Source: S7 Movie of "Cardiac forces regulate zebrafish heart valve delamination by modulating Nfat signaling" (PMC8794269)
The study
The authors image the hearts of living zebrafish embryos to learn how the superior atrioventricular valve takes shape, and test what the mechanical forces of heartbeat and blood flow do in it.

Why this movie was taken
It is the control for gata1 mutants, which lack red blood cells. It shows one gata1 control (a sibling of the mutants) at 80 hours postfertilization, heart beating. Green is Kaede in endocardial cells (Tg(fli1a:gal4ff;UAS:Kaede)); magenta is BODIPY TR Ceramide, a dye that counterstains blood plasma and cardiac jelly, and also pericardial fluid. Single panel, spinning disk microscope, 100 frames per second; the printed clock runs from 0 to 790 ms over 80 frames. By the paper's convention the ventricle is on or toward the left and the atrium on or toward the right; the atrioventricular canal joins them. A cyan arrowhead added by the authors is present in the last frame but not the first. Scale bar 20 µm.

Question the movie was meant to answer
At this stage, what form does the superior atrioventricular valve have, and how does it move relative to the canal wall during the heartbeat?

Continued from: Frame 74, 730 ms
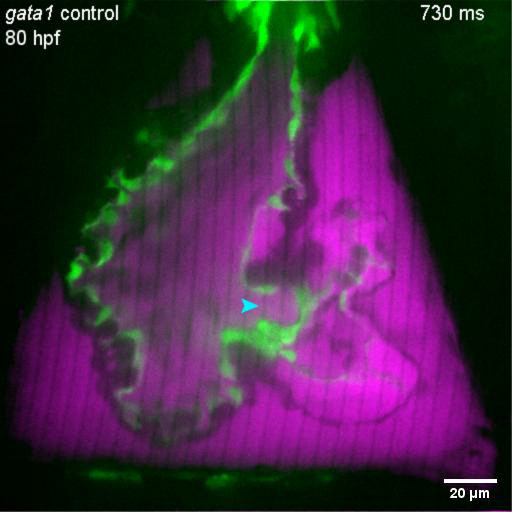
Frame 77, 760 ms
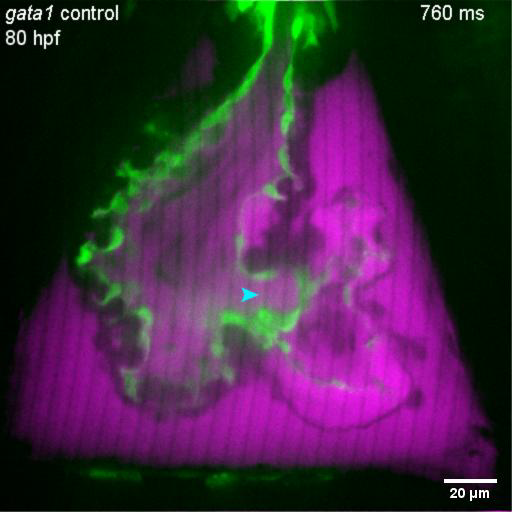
The ventricle passes from peak ejection toward its end for the third time, still shortening while its blood slows. The apex rises another 9–10 µm and the outer wall moves inward by about 4 µm, yet dark ovals, probably red cells, resolve in the lumen by 750–760 ms and the outflow neck narrows from about 13 to 8–9 µm. A Kaede-positive streak appears at 750 ms, about 30 µm short of the outflow neck and aligned with it, and is gone at 760 ms. It may be the cell lost from view at 730 ms, now probably ejected.

The superior leaflet stays seated on the inferior tissue. Leaflet and wall endocardium travel together by about 4–5 µm toward the outflow end, so the pocket keeps its width and its Kaede-positive base. The shortening ventricle is therefore carrying a closed valve, probably still held shut by ventricular pressure.

The lower atrial endocardium moves about 3 µm outward and dark, probably venous, blood gathers against the valve, with no channel across the canal in this plane.

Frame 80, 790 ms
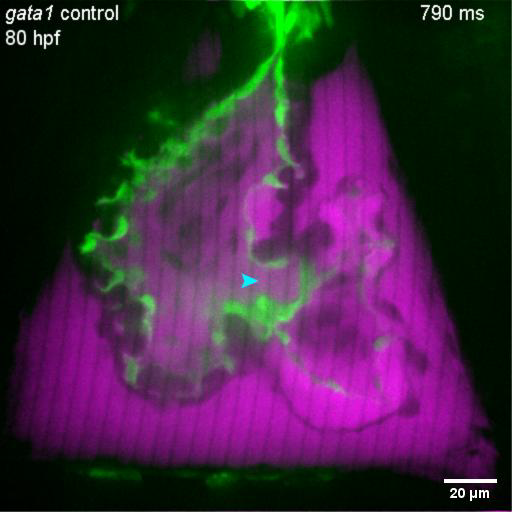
The ventricle reaches the end of ejection for the third time, and its outlet closes while the inlet valve is still shut. The outflow neck narrows from about 8 µm until its endocardial walls meet at 790 ms. Dark ovals, probably red cells, stay resolved in the lumen, so blood there has slowed. The apex rises only about another 5 µm, so shortening is tapering off.

The superior leaflet stays seated on the inferior tissue. Leaflet and wall endocardium travel together about 4–6 µm toward the outflow end, leaving the pocket about as wide as before. The pocket narrows by only about 1 µm in the last step, so the return swing is at most just starting, probably because ventricular pressure still exceeds atrial pressure. The atrium keeps filling: its outer endocardium moves about 7 µm outward.

The movie ends before a third opening, but three closures and two openings show a superior valve that is a leaflet hinged at its atrial end, with a probably blood-filled sinus behind it. It swings away from the canal wall to close and folds back to open.

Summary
The atrium fills the ventricle through the canal, and the superior valve shuts when the ventricle contracts. The beat lasts about 324 ms (roughly 185 per minute). Canal tissues meet at about 20–30, 340 and 660–670 ms. Rising ventricular pressure then probably drives blood behind the superior leaflet, opening a pocket by about 40, 365 and 690 ms; it is 7–8 µm wide within 20 ms and about 10 µm late in ejection. During ejection the apex rises and the outflow neck opens, while shortening muscle carries the seated leaflet and canal wall along together. The outlet closes by about 150, 470 and 790 ms.

The leaflet's tip starts back toward its wall as the outlet closes. The pocket then collapses, and a plasma channel opens at about 200–240 and 520–560 ms, before visible atrial contraction. The filled atrium probably pushes the leaflet back. After a brief pause, atrial contraction abruptly stretches the ventricle and widens the channel to roughly 15–18 µm (280–300 and 610–630 ms). Early and atrial filling phases are also known from other zebrafish work [PMC2773122]. No obvious backflow appears in this plane.

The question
The movie answers this clearly for this fish and optical plane. At 80 hpf the superior valve is a leaflet, not a cushion fixed along the wall: its ventricular end is free, its atrial end is anchored by endocardium, and a sinus open to the ventricle lies behind it. It swings away from the wall to close and folds back to open. The pocket at 380 and 790 ms, its shrinkage at 190 ms and its absence at 620 ms show this. Between 350 and 380 ms the tip moves about 8 µm but the wall only about 2 µm, so canal motion alone cannot explain it. One plane cannot give the leaflet's full three-dimensional form, and a control alone cannot show what red cells contribute. In the study's movie of a gata1 mutant at the same age, the lumen lacks such clear dark silhouettes and the superior tissue opens no comparable pocket, but that is one fish.

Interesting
1. The canal narrows while the atrium is still squeezing (310–330 and 640–650 ms), its superior wall moving inward. Canal muscle may start closure before ventricular pressure seats the leaflet. Confidence is moderate, because the muscle is unlabelled and may pass through the plane. Myocardial calcium imaging with a membrane marker could test the order.

2. The inferior tissue stays wrapped around its wall without a visible pocket, yet its displacement provides most of the late widening. It may act as a seat for the superior leaflet until it matures; other work places inferior valve formation about half a day later, probably by a similar route [PMC13025464]. The asymmetry is clear here; its later fate in this fish is not shown. Gated volume imaging at later stages would test it.

3. A dye-bright layer, probably cardiac jelly, remains thick under the lower atrial endocardium, thinning during filling and thickening during contraction. It might help a thin muscle wall empty the lumen, as has been proposed for jelly in embryonic heart tubes [PMC6463132]. Confidence in the deformation is moderate and in the function low. Mild hyaluronidase treatment, with measurement of atrial stroke volume, could test it.

